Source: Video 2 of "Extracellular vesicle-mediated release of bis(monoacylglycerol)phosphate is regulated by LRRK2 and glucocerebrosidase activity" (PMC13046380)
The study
The authors study how the Parkinson's disease-linked kinase LRRK2 and the lysosomal enzyme glucocerebrosidase relate to the endolysosomal lipid BMP and to extracellular vesicles, using mouse embryonic fibroblasts and human skin fibroblasts.

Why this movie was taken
It is one of a pair of live recordings of skin fibroblasts from patients carrying LRRK2 G2019S; the companion (Video 1) shows a vehicle (DMSO)-treated cell. This cell received the LRRK2 kinase inhibitor MLi-2 (200 nM, 16 h) before imaging. It stably expresses CD63-pHluorin, a pH-sensitive green fluorescent tag on the endolysosomal protein CD63, used as a reporter of exosome release: the tag is dim in acidic compartments and brightens when exposed to neutral pH. Single grey-scale channel, TIRF microscopy (only fluorescence close to the coverslip-facing cell surface is seen), 37°C, 0.3 s per frame. The printed clock runs from 00:00 to 02:41 (apparently min:s). The authors scored sudden fluorescence increases at the surface as fusion events; white circles are their marks for these. Scale bar 10 µm.

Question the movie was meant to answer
In a G2019S LRRK2 cell treated with the kinase inhibitor, do CD63-pHluorin compartments fuse with the plasma membrane, and how often?

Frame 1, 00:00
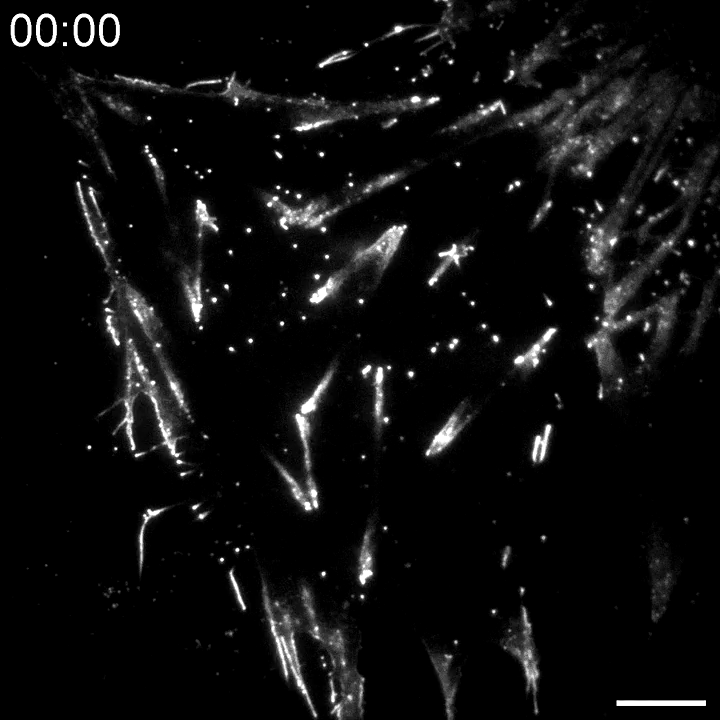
This skin fibroblast is being watched at its underside, where multivesicular endolysosomes may fuse with the plasma membrane and release their internal vesicles as exosomes. CD63 sits on the limiting membrane and internal vesicles of these compartments. Its pHluorin tag faces the acidic lumen and stays dim until fusion opens the lumen to neutral medium, so a fusion should appear as an abrupt local flash. In other work, G2019S raises LRRK2 kinase activity and phosphorylation of Rab GTPases that direct endolysosomal traffic. Here MLi-2 has blocked that kinase for 16 hours, and the test is whether fusion still occurs and how often, judged against the vehicle-treated companion cell.

At the start, the cell already carries CD63-pHluorin at neutral pH, probably mostly at its surface. The tapered, often aligned streaks are probably patches of ventral membrane held close to the glass near adhesions, while membrane arching beyond the evanescent field would leave the dark gaps. The discrete puncta could be surface clusters, vesicles already released and stuck beneath the cell, or compartments that are not fully acidic. Acidic endolysosomes waiting to fuse would be nearly invisible. No fusion is marked yet, and standing brightness in one frame cannot reveal one.

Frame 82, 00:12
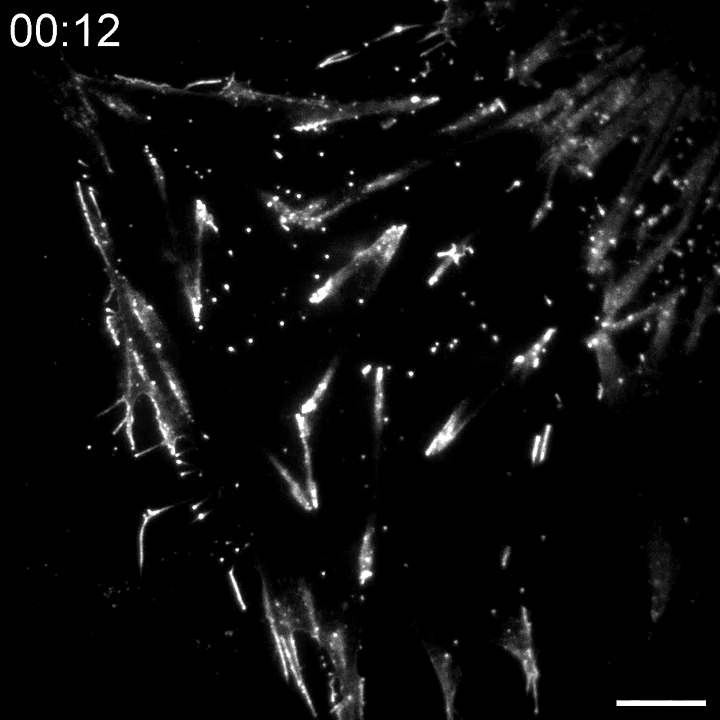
The cell shows no convincing fusion during these 12 seconds: no new CD63-pHluorin flash appears and persists on its dark underside, and none is marked. That is too short a window to judge the rate under MLi-2. Any acidic endolysosomes docked at the membrane would stay dim, so the quiet does not show that none are ready, and a small flash inside a bright patch could be hidden.

The isolated puncta beneath the cell's centre mostly hold position, but many are already dimming: a typical one keeps about 86% of its starting signal, and some only half. Holding still argues against endosomes travelling on microtubules and fits surface clusters or earlier-released vesicles stuck to the substrate; in other cells, immobile CD63-pHluorin puncta left on the substrate are exosome deposits (PMC7190671). Gradual loss without movement is what bleaching would do to such isolated material, which has no fresh CD63 to draw on. A few puncta near the broad streaked region and within the adhesion-like patches shift or change shape slightly, probably through local membrane movement or short-range transport. The streaks keep their layout, so the cell's close contacts with the glass are stable on this timescale.

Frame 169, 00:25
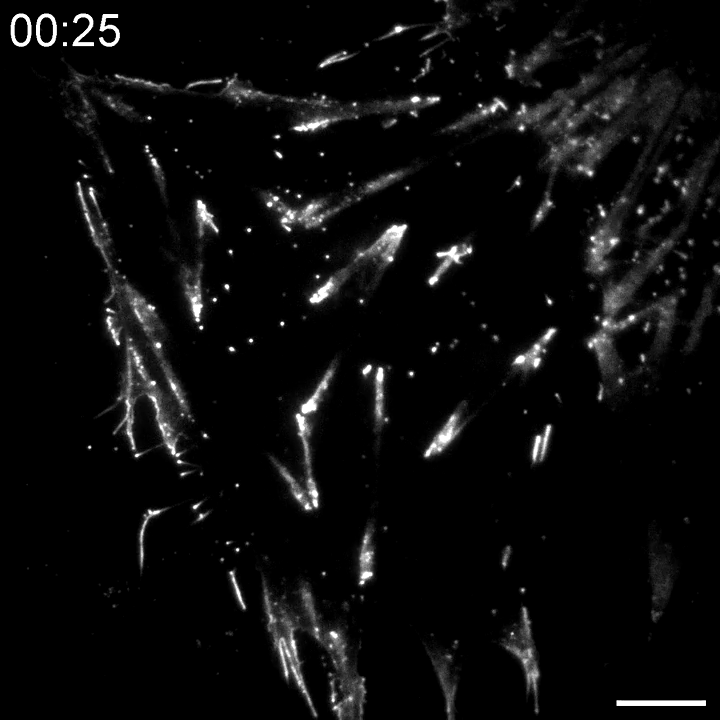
The cell still shows no convincing fusion: no CD63-pHluorin spot on the dark central underside flashes abruptly, and none is marked. That extends the quiet stretch to 25 seconds, consistent with infrequent fusion. It still cannot show whether MLi-2 raised or lowered the rate, which needs the whole recording and the vehicle-treated companion.

One new spot does build on the dark membrane above the paired short streaks, but slowly. It is barely detectable at 00:12, clear by about 00:17 and still gaining at 00:25. A climb over many seconds suits a neutral carrier settling toward the glass or CD63 gathering in the membrane better than a pore opening.

Around the adhesion-like patches the membrane is locally active. The branched, star-like structure near the cell's centre rearranges its short arms while its stem stays put, and a spot at the edge of the neighbouring wedge-shaped patch becomes more distinct. Small puncta bordering the broad streaked region also change position. These changes probably reflect ruffling or tubular remodelling of CD63-bearing membrane, or short-range movement of incompletely acidified carriers. A small fusion within an already bright patch would be hard to tell apart from these. Most isolated puncta stay in place while they keep dimming, which fits bleaching of stationary material.

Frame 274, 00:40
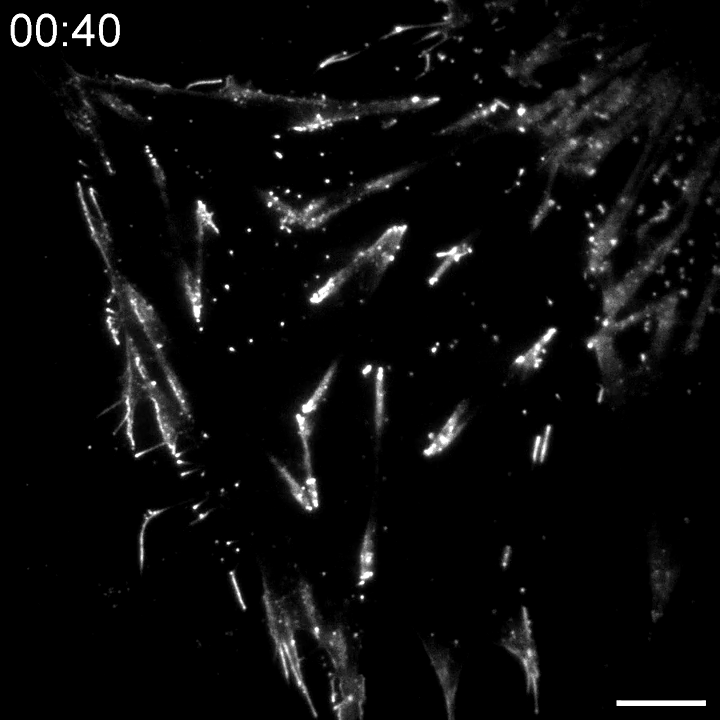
The cell now gives its first author-scored fusion. At 00:27 a small CD63-pHluorin spot lights within about 0.3 seconds on the dark membrane beside the tip of a lower adhesion-like patch, and it is gone about two seconds later. So fusion can still occur with LRRK2 inhibited. The brief, dim signal probably reflects a small compartment whose lumen was neutralised and whose CD63 then diffused into the membrane or left with released vesicles; closure of the pore and reacidification is also possible. In HeLa cells, CD63-pHluorin fusions glowed for far longer, nearly two minutes on average, while a membrane protein delivered by ordinary carriers faded in about two seconds (PMC5839777), so this could be a small carrier holding some CD63 rather than a full multivesicular compartment.

The spot above the paired short streaks, already present at 00:25, brightens further to about 00:36 and dims slightly by 00:40 without moving. Its slow build-up argues against a sudden fusion there and for a neutral compartment or cluster held near the glass.

The lower patch becomes more beaded by 00:40, and at 00:38 one bead on its flank brightens over roughly a second and stays. That could be CD63 gathering or a small unmarked fusion. The image sharpens slightly at 00:28, which may account for some of the beading.

A single marked event suggests infrequent fusion, but cannot show what MLi-2 changed.

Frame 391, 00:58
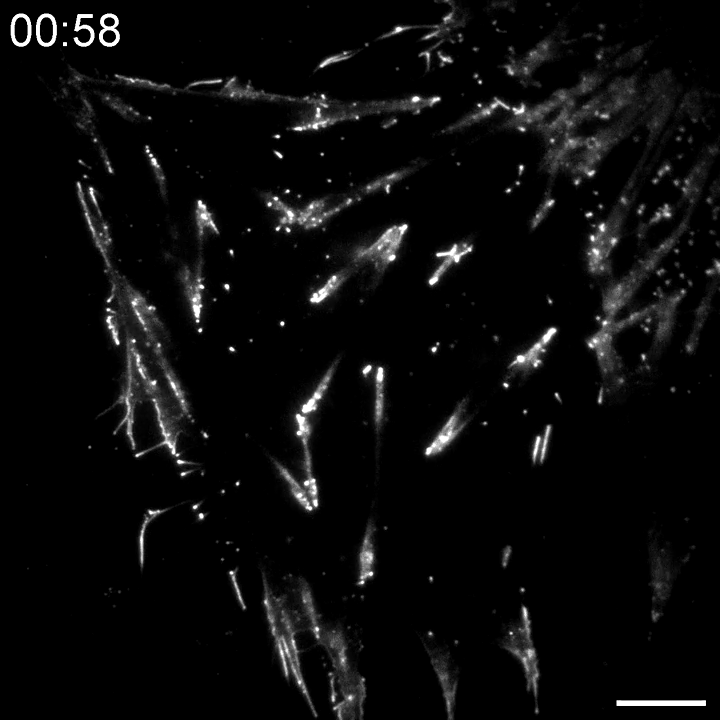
The cell shows no marked fusion in these 18 seconds, and its two brightening spots are weak candidates. The first, just off the lower end of the wedge-shaped patch above the paired short streaks, was a faint spot before this interval. It gains in two stages, at about 00:41 and 00:50, each spread over seconds, and then holds. Stepwise gain at a fixed site fits a neutral compartment or cluster settling closer to the glass or receiving more CD63, rather than one pore opening.

The second appears by 00:46 to 00:48 beside a lower patch. It brightens over about a second while drifting a few tenths of a micrometre, then falls to roughly half by 00:58. Movement before and during the brightening suggests a neutral carrier entering the TIRF field, although a fusion cannot be excluded.

Elsewhere the membrane remodels more slowly. A short projection forms along the long upper strand by about 00:46 and persists, probably a tubule or small fold. The lower patch loses its flank bead, so CD63 clusters there are transient; other patches look more beaded at 00:58, but the whole image sharpens at 00:56, so that gain may not be biological. The spot above the paired streaks stays in place, consistent with anchored material. Fusion still looks infrequent.

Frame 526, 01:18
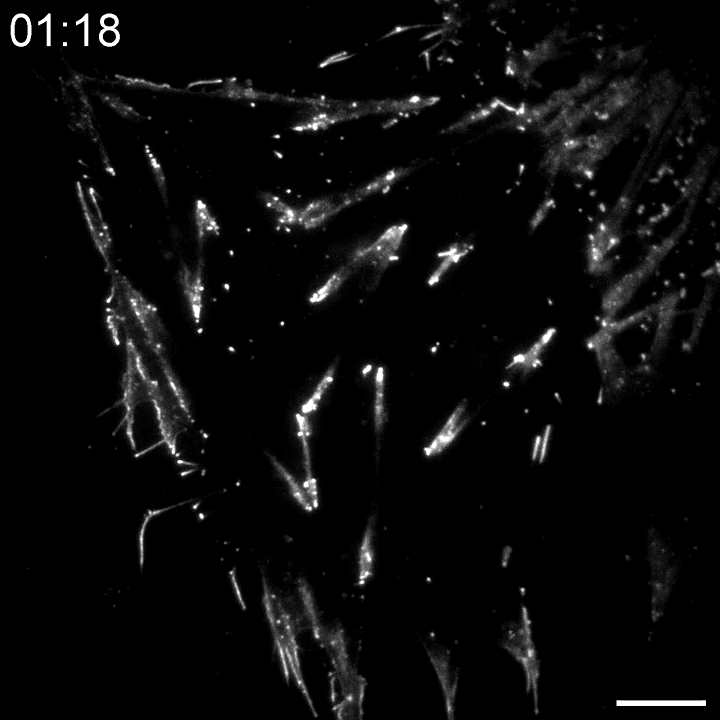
The cell shows no marked fusion in these 20 seconds, so one author-scored event remains in 78 seconds. Release under MLi-2 still looks infrequent in this cell, though only the companion can show whether that is unusual. At about 01:17 a new unmarked CD63-pHluorin spot does light on dark membrane just below the long upper strand. It brightens steadily over about 1.5 seconds, slower than the marked event, so a neutral carrier arriving at the glass is at least as likely as a fusion.

The candidate just off the lower end of the wedge-shaped patch stays in place and is, if anything, brighter at 01:18. Its persistence without decay is a weak match for a compartment emptying CD63-pHluorin into the membrane, and fits material held near the glass, such as a surface cluster, trapped vesicles or a tethered neutral compartment. The spot beside the lower patch also stays, waxing and waning over seconds, as a compartment bobbing in the evanescent field would.

The patches keep remodelling. By 01:08 a bright bead forms within the oblique central band and persists, while a bead on the neighbouring patch draws out into a short rod. The projection on the upper strand has flattened by 01:18. Local CD63 clustering and membrane tubulation probably explain these changes, although the new bead could hide a small fusion.

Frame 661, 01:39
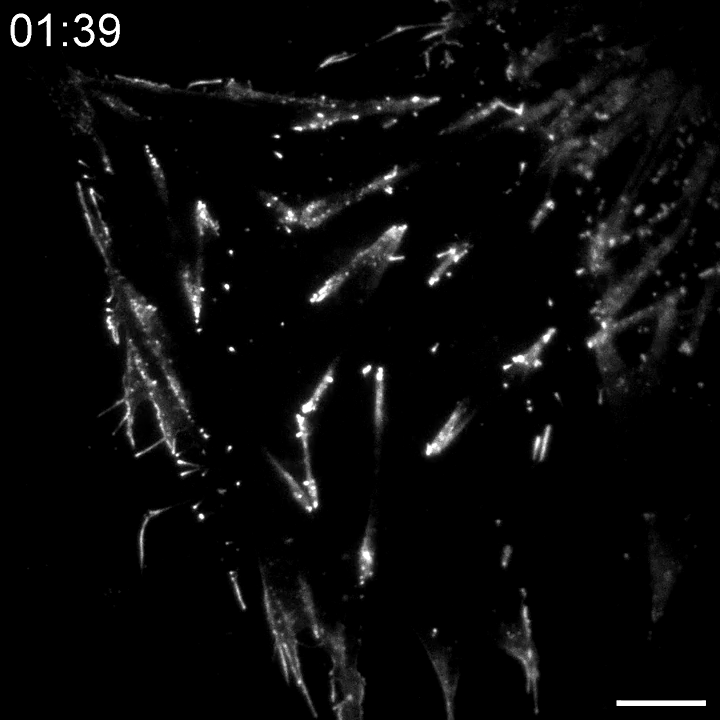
The cell gives its second author-scored fusion, so fusion still occurs with LRRK2 inhibited, at two marked events in 99 seconds. A very faint CD63-pHluorin spot shows on dark membrane above a short lower patch for about a second, then jumps to full brightness within one 0.3-second step at 01:31. That order fits a dim compartment arriving at the membrane and then opening to neutral medium. It stays put and keeps about four-fifths of its signal at 01:39. The first marked event was gone in two seconds, so this compartment probably left vesicles trapped beneath the cell or kept its CD63 clustered. In HeLa cells, long CD63-pHluorin signals were attributed mainly to exosomes held at the surface (PMC5839777).

The older spot above the paired short streaks brightens for a few seconds around 01:27 and shifts slightly. A partner builds up just above it from about 01:34, making a close doublet by 01:39. The slow build-up suggests a neutral carrier or split cluster more than a fusion.

The two candidates from the previous minute part ways. The spot below the wedge-shaped patch dims only modestly and stays, while the one beside the lower patch fades smoothly from 01:31 and is gone by about 01:39. The latter was not permanently anchored: its compartment may have acidified, moved out of the evanescent field or dispersed. Beads on the patches also rearrange, consistent with continued local membrane remodelling.

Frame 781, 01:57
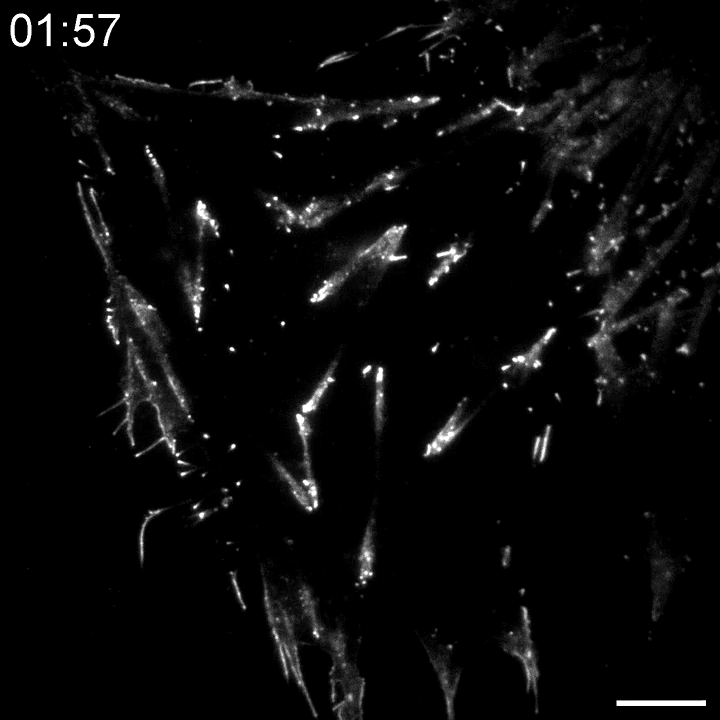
The cell gives its third author-scored fusion, and this one looks strongest. At 01:45 a CD63-pHluorin spot flares within about 0.6 seconds at the edge of the broad streaked region, right beside a spot already present there. Over the first second the brightness spreads into a halo reaching almost a micrometre from the centre. The halo then shrinks within about two seconds, while the compact core stays bright for some four seconds and returns near its starting level by about 01:53. An abrupt rise with outward spread fits a compartment opening to neutral medium and CD63 from its limiting membrane diffusing away; the slower core probably holds vesicles or CD63 still at the site, though resealing and reacidification could also dim it. The larger flash suggests more tagged cargo than in the earlier two. Three marked events in 117 seconds show that release continues under MLi-2, still sparsely.

The unmarked doublet above the paired streaks fades to a faint single spot, faster than its neighbours bleach, so its material was not permanently held. Short rods extend from the streaked region's edge, probably tubules or small protrusions, and beads in a lower patch disperse, continuing the local remodelling.

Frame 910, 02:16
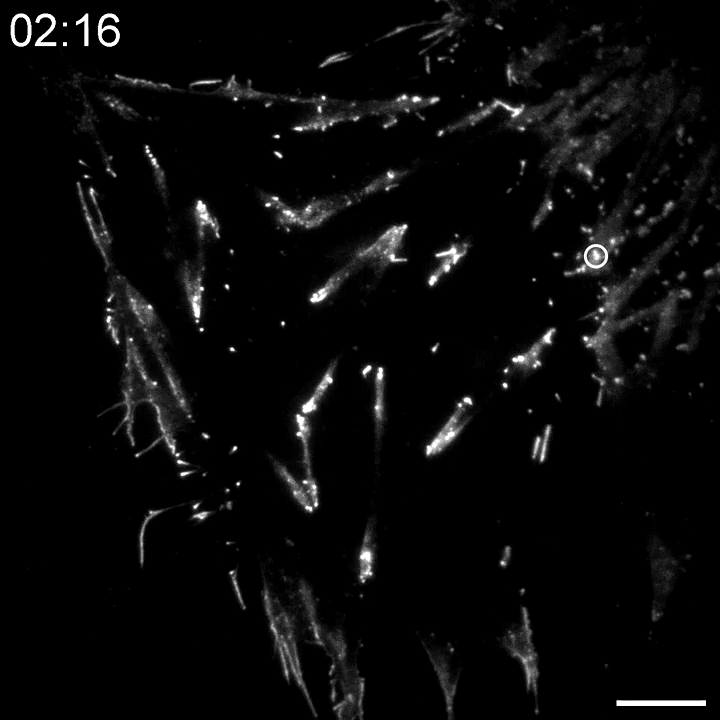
The cell gives its fourth author-scored fusion, again at the edge of the broad streaked region, so release continues with LRRK2 inhibited, at four marked events in 136 seconds. By 02:13 a bright CD63-pHluorin spot is circled on mottled membrane where no comparable spot stood out at 02:09, and it is slightly smaller but still bright at 02:16. This fits a compartment opening to neutral medium and keeping some CD63 or vesicles at the site for at least a few seconds. Because the surrounding membrane already carries beads, local clustering is harder to exclude here than on the dark underside.

By contrast, a bead at the upper end of one central wedge-shaped patch builds gradually from about 02:00 and persists. That slow gain argues for CD63 gathering in the membrane rather than a sudden fusion. Beads in a lower patch also condense into a brighter cluster, while the streaked region's edge thins and becomes more punctate, probably through continued membrane remodelling or slight withdrawal from the glass.

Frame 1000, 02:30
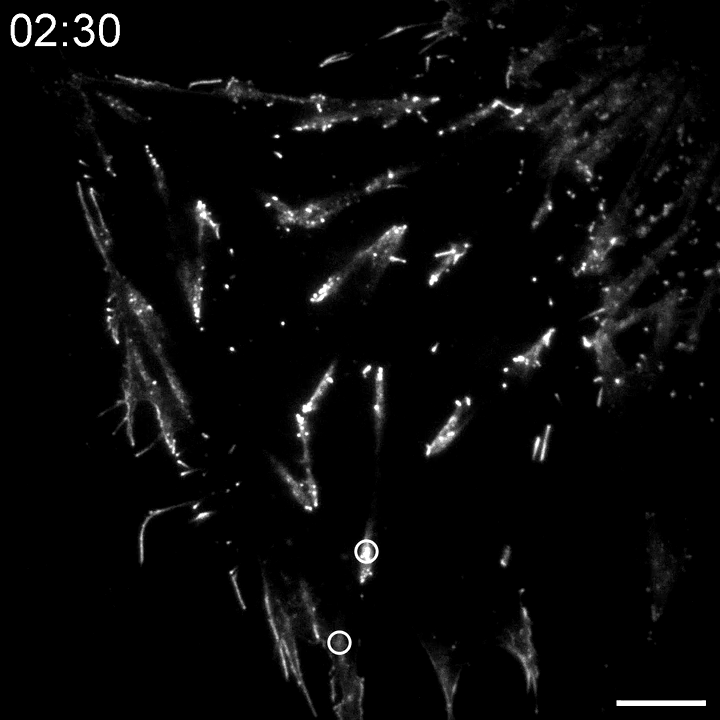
The cell gives its fifth author-scored fusion at 02:29, so release continues with LRRK2 inhibited. On a lower patch already bright with CD63-pHluorin, the signal jumps within one 0.3-second step and spreads slightly outward, while other patches and the nearby strand stay steady. That abrupt, local rise fits a compartment opening to neutral medium, even though the patch's own brightness makes its size hard to judge.

A sixth circle is also on screen at 02:30, at the upper end of a ventral strand, but the membrane inside it carries only its usual faint, diffuse signal. No spot has yet lit there, so this site cannot be counted from what is visible so far. With so few events, two marks close together could be chance.

The fourth event fades by about 02:18 to 02:21, so most of its signal was lost within roughly eight seconds, consistent with CD63 dispersal or vesicle release, or with reacidification after resealing.

Several separate patches look more beaded together from about 02:28. Such synchrony suggests sharper focus rather than CD63 clustering, so beading alone is poor evidence of remodelling here.

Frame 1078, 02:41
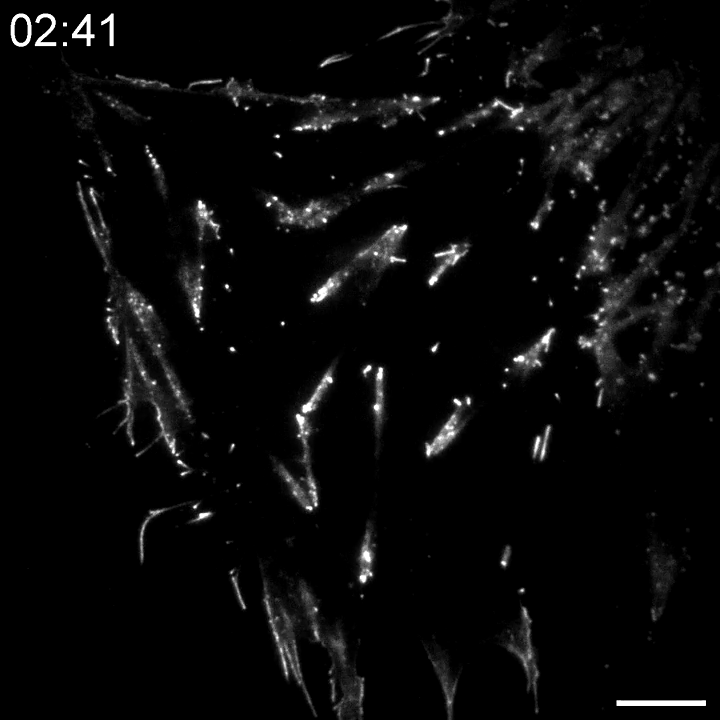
The cell completes its sixth and last author-scored fusion, making six in 161 seconds, or roughly two per minute. Inside the lower mark a compact CD63-pHluorin spot lights at 02:31, dips, brightens again within about a second and is back at baseline by 02:34. This fits a small compartment opening and quickly losing its tagged cargo from the site. The second peak could be a pore that flickers or a second small compartment at the same place.

The fusion on the lower patch dims over about four seconds from its onset, but an unmarked bead brightens at the patch's lower end by 02:35 and persists. This could be another fusion, CD63 clustering or a change in membrane height. The diffuse signal on the nearby ventral strand also broadens, probably because membrane settles toward the glass, since a small fusion would supply little CD63.

So fusion continues with LRRK2 inhibited. The vehicle-treated companion carries 21 author marks over the same duration, which points to fewer fusions under MLi-2, but one cell of each kind cannot establish it. In mouse neurons, G2019S raises CD63-pHluorin fusion and MLi-2 blocks the rise (PMC12280970).

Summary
This G2019S fibroblast can fuse CD63-bearing endolysosomes with its underside while LRRK2 is inhibited. Acidity quenches the luminal pHluorin until fusion opens the compartment to neutral medium. Its signal then falls if CD63 spreads, vesicles leave, or the compartment reseals and reacidifies, and can linger if cargo stays put.

The authors mark six fusions in 161 seconds, beginning at about 00:27, 01:31, 01:45, 02:12, 02:29 and 02:31. All six brighten within about 0.6 seconds, then differ. The 00:27 signal lasts two seconds and the 02:31 one about three. The 01:45 flare throws out a brief halo and is gone in eight seconds, and the 02:12 event fades over eight to nine. The 01:31 spot stays in place and takes some 15 seconds to halve, as trapped vesicles might. Unmarked spots mostly brighten over one to many seconds, or drift as they do so, and are more likely neutral carriers or surface clusters.

Throughout, the cell kept the layout of its adhesion-like patches, probably membrane held close to the glass, while their beads and short rods rearranged. Some beading reflected stepwise changes in focus.

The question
CD63-pHluorin compartments very probably do fuse with the plasma membrane after MLi-2. The 01:45 flare is the clearest case, supported by the abrupt onsets at 01:31, 02:12, 02:29 and 02:31; the 00:27 event is abrupt but brief enough to be a small recycling carrier. Six marks give about 2.2 events per minute for the imaged area. The vehicle-treated companion carries 21 marks over the same duration, about 7.8 per minute, so this pair points to fewer fusions when the kinase is inhibited. In mouse cortical neurons, G2019S raised CD63-pHluorin fusion 2.2-fold and MLi-2 blocked the rise (PMC12280970). The pair alone cannot prove it: it is one cell each, their footprints differ, and many of the companion's marks are small, brief flashes that this cell's bright patches could hide. Three of the six came after 02:09, too few to show acceleration.

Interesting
First, the isolated puncta beneath the cell fall into two classes. About two-thirds fade to almost nothing without moving, at nearly the same pace as puncta on bare glass around the companion cell (about a fifth against a quarter of the starting signal left at 78 seconds). The rest keep most of their signal, and the large patches keep about two-thirds. Bleaching of isolated deposits therefore explains the loss without any clearance by the cell, and the lasting puncta are probably still connected to membrane that supplies fresh CD63. Fairly sure of the bleaching, less of the connection. Photobleaching single puncta and watching for recovery, with acid quenching of surface pHluorin, would test it.

Second, five of the six marked fusions lie within or close to adhesion-like patches or the streaked region; the 01:31 event lies more than 3 µm from any. Delivery might favour contact sites, but TIRF may simply miss fusions on raised membrane. Low confidence with six events. Imaging paxillin and microtubules, with randomised positions and volumetric imaging, would test it.

Third, short rods form on several patches; one on a wedge-shaped patch, drawn from a bead around 01:08 to 01:18, remains at 02:41. These could be CD63-bearing tubules or membrane folds. Fairly sure they form, unsure what they are. A membrane dye, BAR-domain markers and correlative electron microscopy would tell, with vehicle-treated cells showing whether LRRK2 matters.

